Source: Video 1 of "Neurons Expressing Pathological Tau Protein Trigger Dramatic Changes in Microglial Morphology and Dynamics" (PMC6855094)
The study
The authors use live confocal imaging of transgenic zebrafish to examine microglia, the resident macrophages of the brain, in wild-type brains and in brains whose neurons express a human mutant Tau protein (hTau P301L). They measure microglial shape, process and cell body dynamics, and phagocytosis.

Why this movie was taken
It is the wild-type control for the time-lapse comparison. It shows a dorsal view of the optic tectum of a living, anaesthetised, agarose-mounted 7 dpf Tg(ApoE-eGFP) fish with no Tau transgene. Green is eGFP from the ApoE-eGFP line, used to label microglia; other green signal in the field is not explained by the paper. There is one colour channel and a single view. Frames are 30 s apart for about 15 min, played at 8 frames/s. No clock or scale bar is visible in the frames supplied; the scale of this file is not stated.

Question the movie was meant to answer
In a wild-type brain, what shape are the microglia, and how, if at all, do their processes and cell bodies change or move over 15 min?

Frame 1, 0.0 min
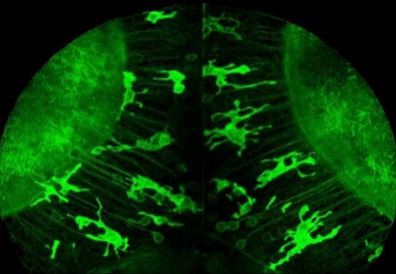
The microglia, the brain's resident macrophages, are at work here in both lobes of a healthy larval tectum. About fifteen strongly eGFP-labelled cells or cell fragments lie mostly among the neuronal cell bodies between the midline and the lateral neuropil, where axons and dendrites synapse. In zebrafish generally, macrophage precursors colonise the tectum in the first days of life, drawn partly by dying neurons, then survey the tissue and engulf debris. They use thin actin filopodia and thicker branches that contain both actin and microtubules (PMC9674339).

The dimmer round cells, each with a thin fibre running toward the neuropil, are probably periventricular neurons or radial glia also expressing the reporter; in the zebrafish tectum apoeb transcripts also occur in cells that are not microglia (PMC8822359). Such fibres may account for the diffuse neuropil signal.

The microglia are branched but not finely ramified: most have an irregular, elongated body and a few thick arms, some forked. Several arms end in swellings, and one elongated cell near the midline has a rounded, dim-centred end, possibly a phagosome or a process wrapped around a neighbour. Some cells end abruptly at the midline, perhaps at an image join, so their arms may be incomplete.

This shape suggests active surveillance, but one frame cannot show movement. The next 15 minutes test whether arms remodel while bodies stay put, providing the baseline for Tau-expressing brains.

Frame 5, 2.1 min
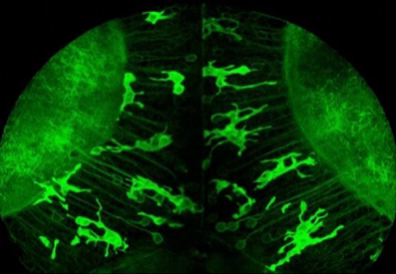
The microglia are extending and remodelling arms within minutes while their cell bodies hold position, the first direct support for surveillance by stationary cells. The branched microglia beside the midline makes the clearest extension: one arm broadens into a club at 0.5 min, then carries that club backward on a thinning stalk, advancing almost two neuronal cell-body widths by 2.1 min. In zebrafish, thick microglial branches contain both actin and microtubules (PMC9674339), so both probably support this growth.

In the posterior microglia of the other lobe, a slender lateral arm swells into a broad lobe within about a minute, then splits into finger-like branches by 2.1 min, while its long thin arm barely changes. The lobe could be probing or starting to form a phagocytic cup; possible targets are unlabelled and no closed cup is seen.

Bright fragments appear or enlarge near that cell, mostly between 0.5 and 1.1 min. They are probably microglial arms growing into, or shifted into, the imaged depth. Back in the midline cell's lobe, a many-fingered posterior microglia shrinks the bulb on its stalked arm. The fibres and neuronal bodies barely shift, so sideways drift cannot explain these changes.

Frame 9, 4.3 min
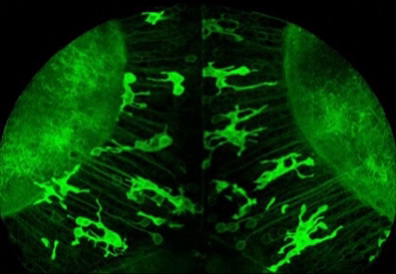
The many-fingered posterior microglia, in the lobe opposite the posterior cell described before, now reshapes several fingers while its body and long arms stay nearly fixed. The forked tip of one finger fills into a bulb by 2.7 min and then persists; a second finger farther back thickens and grows a lobed tip by 4.3 min, as the bulb on the stalked arm narrows. Whether material passes between fingers or each changes alone cannot be told from one reporter. The bulbs may be probing tips or brief phagocytic attempts; elsewhere in the zebrafish brain about 40% of microglial cups are aborted (PMC9674339).

The branched midline cell stops advancing its club, which stays on a thin stalk while a neighbouring arm bends across and meets the stalk by 4.3 min. A curled arm on the same cell fades, by retraction or by leaving the imaged depth.

The microglia next to the neuropil in this lobe keeps its ring-shaped gap and its hooked side arm, whose tip fades and then extends again by 3.2 min. Across the midline, the forward neuropil-edge cell thickens one side arm and then lengthens another. In the first posterior cell, an apparently separate fragment joins a finger by 2.7 min, supporting the idea that some fragments belong to nearby microglia.

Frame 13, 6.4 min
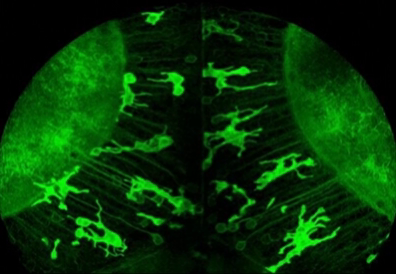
The branched microglia beside the midline reinforces its new arm: a swelling forms where a neighbouring arm meets the thin stalk at 4.8 min and reaches the club by 5.4 min, leaving a thick stalk by 6.4 min. Cytoplasm and membrane probably flow along the arm, stabilising it after its fast first extension.

The many-fingered posterior microglia keeps changing sister fingers out of step. The lobe on its lowest finger narrows to a slender point by 5.4 min. The finger above it then swells at the tip from about 5.9 min and reaches farther outward by 6.4 min, as the long-lived bulb on the finger above that shrinks. The short life of the first lobe fits a probing tip or an abandoned phagocytic attempt, though tilting through the imaged depth could add to the sequence. The body and long arms stay in place.

Across the midline, the forward neuropil-edge cell thins a knobbed side arm and gains a continuous short lower arm by 4.8 min where only a fragment lay. The hooked arm and ring-shaped gap barely change, so remodelling is uneven even within one lobe.

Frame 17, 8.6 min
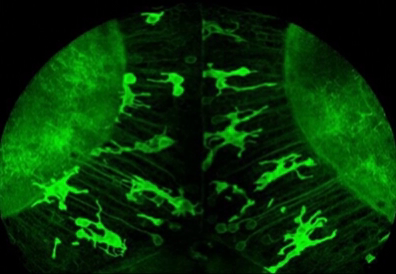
The star-shaped microglia at the neuropil edge closes the gaps between its branch bases by about 8.0 min, giving a broader centre without moving away; membrane spreading or a small depth change could do this.

Across the midline, the many-fingered posterior microglia goes on reshaping single arms. The finger that had swollen by 6.4 min slims from about 7.0 min and has a thin, bent end by 8.6 min, the finger above it also loses its widened tip, and a new knob sprouts from the base of the stalked arm between 8.0 and 8.6 min. Each bulb therefore lasts only minutes, as expected of probing tips, although failed phagocytic cups could look similar. The body and long arms hold position.

The microglia beside the neuropil in that lobe begins to remodel its ring. A thin strut grows along one side from about 7.0 min and the opening loses roughly a sixth of its area by 8.6 min, so this loop is not fixed; the hooked arm beside it is. In the star-shaped cell's lobe, the forward edge cell briefly knobs a side arm at 7.0 to 7.5 min and keeps its short lower arm. Beads along the neuropil border beyond it grow more distinct, possibly an arm starting to form or rising into the imaged depth.

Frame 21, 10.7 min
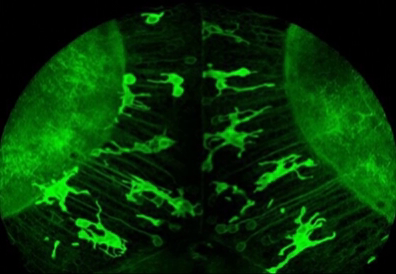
The branched midline microglia opens the club at the end of its arm into a cup, the most phagocytosis-like shape so far. The tip is notched at 9.6 min, forms a clear U by 10.2 min and narrows its mouth by 10.7 min. In zebrafish, microglia take up most dying neurons at the tips of long branches (PMC9674339), so this could be an attempted engulfment. Neurons and dying cells are not marked, so membrane curving around a living neighbour is equally possible.

The star-shaped microglia at the neuropil edge keeps its broadened centre but reshapes its arms in opposite directions. The foot-like end of its posterior arm slims by about 9.6 min, its lateral arm shortens slightly, and its medial arm reaches a little farther by 10.7 min. Growth in one arm and withdrawal in another could explain this, though small depth changes could alter apparent lengths.

Across the midline, the many-fingered posterior cell remodels more gently: its lateral arm curls at the tip and its side spurs become less prominent, while the body stays put. A far-posterior fragment collapses from a diamond to a narrow sliver between 9.1 and 9.6 min, and another appears near the opposite posterior cell by 10.7 min; both could be arms changing shape or depth. The hooked arm remains stable.

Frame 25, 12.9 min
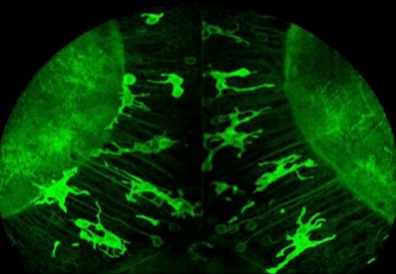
The forward neuropil-edge microglia builds a new arm along the neuropil border while its body stays anchored. Only separate beads marked this path before; they thicken and link from 11.2 min and form a nearly continuous, side-branched process by 12.3 to 12.9 min. The cell's short lower arm persists beside it, so this is added reach rather than regrowth of a lost arm, unless the arm is partly rising into the imaged depth.

Across the midline, the cup on the branched cell's arm closes into a rounded, dim-centred bulb by 11.2 to 11.8 min, about as wide as a neuronal cell body, then shows a notch again by 12.9 min. It stays at the arm's end and is not carried to the cell body, so engulfment remains unproven.

The elongated microglia in the forward edge cell's lobe lengthens a thin side arm toward the neuropil, beside the radial fibres. The many-fingered posterior cell straightens its curled lateral tip and enlarges a medial spur. The star-shaped cell tapers the end of its posterior arm to a point.

The small fragment behind the star-shaped cell is gone by 11.8 min, and several pieces near the opposite midline shrink or fade. A faint midline structure sharpens meanwhile, so a slow depth shift may contribute. The hooked arm remains stable.

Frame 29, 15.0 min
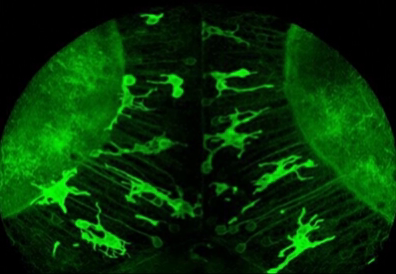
The forward microglia at the neuropil edge now sends a side arm toward the midline while its body stays put, the clearest growth of this interval. The arm's tip turns forward at 13.4 min, lengthens by 13.9 min, thickens briefly at 14.5 min and becomes a thinner, longer, small-tipped process by 15.0 min. A tip that swells and then thins as the arm advances suggests stepwise probing. A lower side arm on the same cell also splays into finer branches, and its new arm along the border persists.

Other cells in this lobe extend too. The elongated microglia's thin arm becomes a nearly continuous line running beside the radial fibres toward a bright bead near the neuropil, and the cell with the dim-centred end completes a fine beaded process toward the midline.

Across the midline, the branched cell's bulb is notched through 14.5 min and rounded with a dim centre at 15.0 min, still at the end of its arm. Repeated opening and closing fits a cup that has not committed, but a vacuole or membrane around a neighbour would look alike. The ring beside the neuropil has narrowed to about half its first area. Faint posterior fibres sharpen, so depth may contribute.

Over 15 minutes, these wild-type microglia remain branched, with mobile arms, some long-lasting processes and bodies that shift by less than about a tenth of their width relative to the tissue.

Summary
Microglia in this wild-type tectum survey the tissue between the neuronal cell bodies by reshaping their arms while their bodies stay in place. At 0.0 min they are branched, with irregular bodies and a few thick arms. By 2.1 min the branched midline microglia drives a club-tipped arm almost two neuronal cell-body widths backward, and a posterior microglia in the other lobe broadens an arm and splits it into fingers. Through 8.6 min bulbs swell and shrink on the fingers of the opposite, many-fingered posterior microglia, whose outline is simpler by 15.0 min. The star-shaped microglia at the neuropil edge fills the gaps between its branches by about 8.0 min. The midline cell's club opens into a cup at 10.2 min and closes by 11.2 to 11.8 min. The forward edge microglia builds an arm along the neuropil border from about 11.2 min and extends a side arm from 13.4 to 15.0 min. The hooked arm lasts with little change. Actin and microtubules probably drive the remodelling, as known for zebrafish microglia (PMC9674339), though neither is labelled. A slow change in depth may explain some fragments that appear or vanish. No engulfment was followed from start to finish.

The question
The microglia are branched, with irregular or elongated bodies and a few thick, often forked arms. Their arms extend, retract, swell and thin within one to a few minutes. Their bodies change outline, but once the slow drift of the whole tissue is removed they shift by less than about a tenth of their width in 15 min. The movie answers this clearly in kind but only partly in amount. The 0.0 and 2.1 min frames show arm extension, the 4.3 and 8.6 min frames show fingers remodelling, the 12.9 and 15.0 min frames show arm growth at the neuropil edge, and the 0.0 and 15.0 min frames show bodies holding position. Fragments at the posterior margins change mainly at every second frame, so their timing is good only to about a minute. Without a scale or depth information, speeds in micrometres and movement in depth cannot be measured, and one fish cannot show how Tau changes this behaviour.

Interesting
First, the branched midline microglia sends out a club, opens it into a cup and closes it to a dim-centred bulb about as wide as a neuronal cell body, then notches and rounds it again by 15.0 min without drawing it to the body. The forward edge microglia's front end also becomes ring-like by 10.7 min. These could be phagocytic cups, some of them aborted, vacuoles or membrane around a neighbour. I am confident of the shapes but not their cause. Labelling neurons, dying cells and acidic compartments in full-depth movies would separate these options.

Second, remodelling is uneven: the hooked arm persists while the ring-shaped gap on the same cell gains a strut and narrows to about half its area. Stable arms may hold contacts, and active ones may be searching. I am moderately confident of the difference, since tilt could also narrow a ring. Longer 3D tracking with actin and microtubule reporters would test it.

Third, most bright microglial bodies lie outside the neuropil, and several long arms run parallel to the radial fibres, including one thin arm that lengthens beside them from about 7 to 15 min. The fibres may guide arms, or tight packing may force this alignment. Confidence in guidance is low, and diffuse neuropil signal could hide fine arms. A microglia-specific reporter and local fibre ablation would test both.

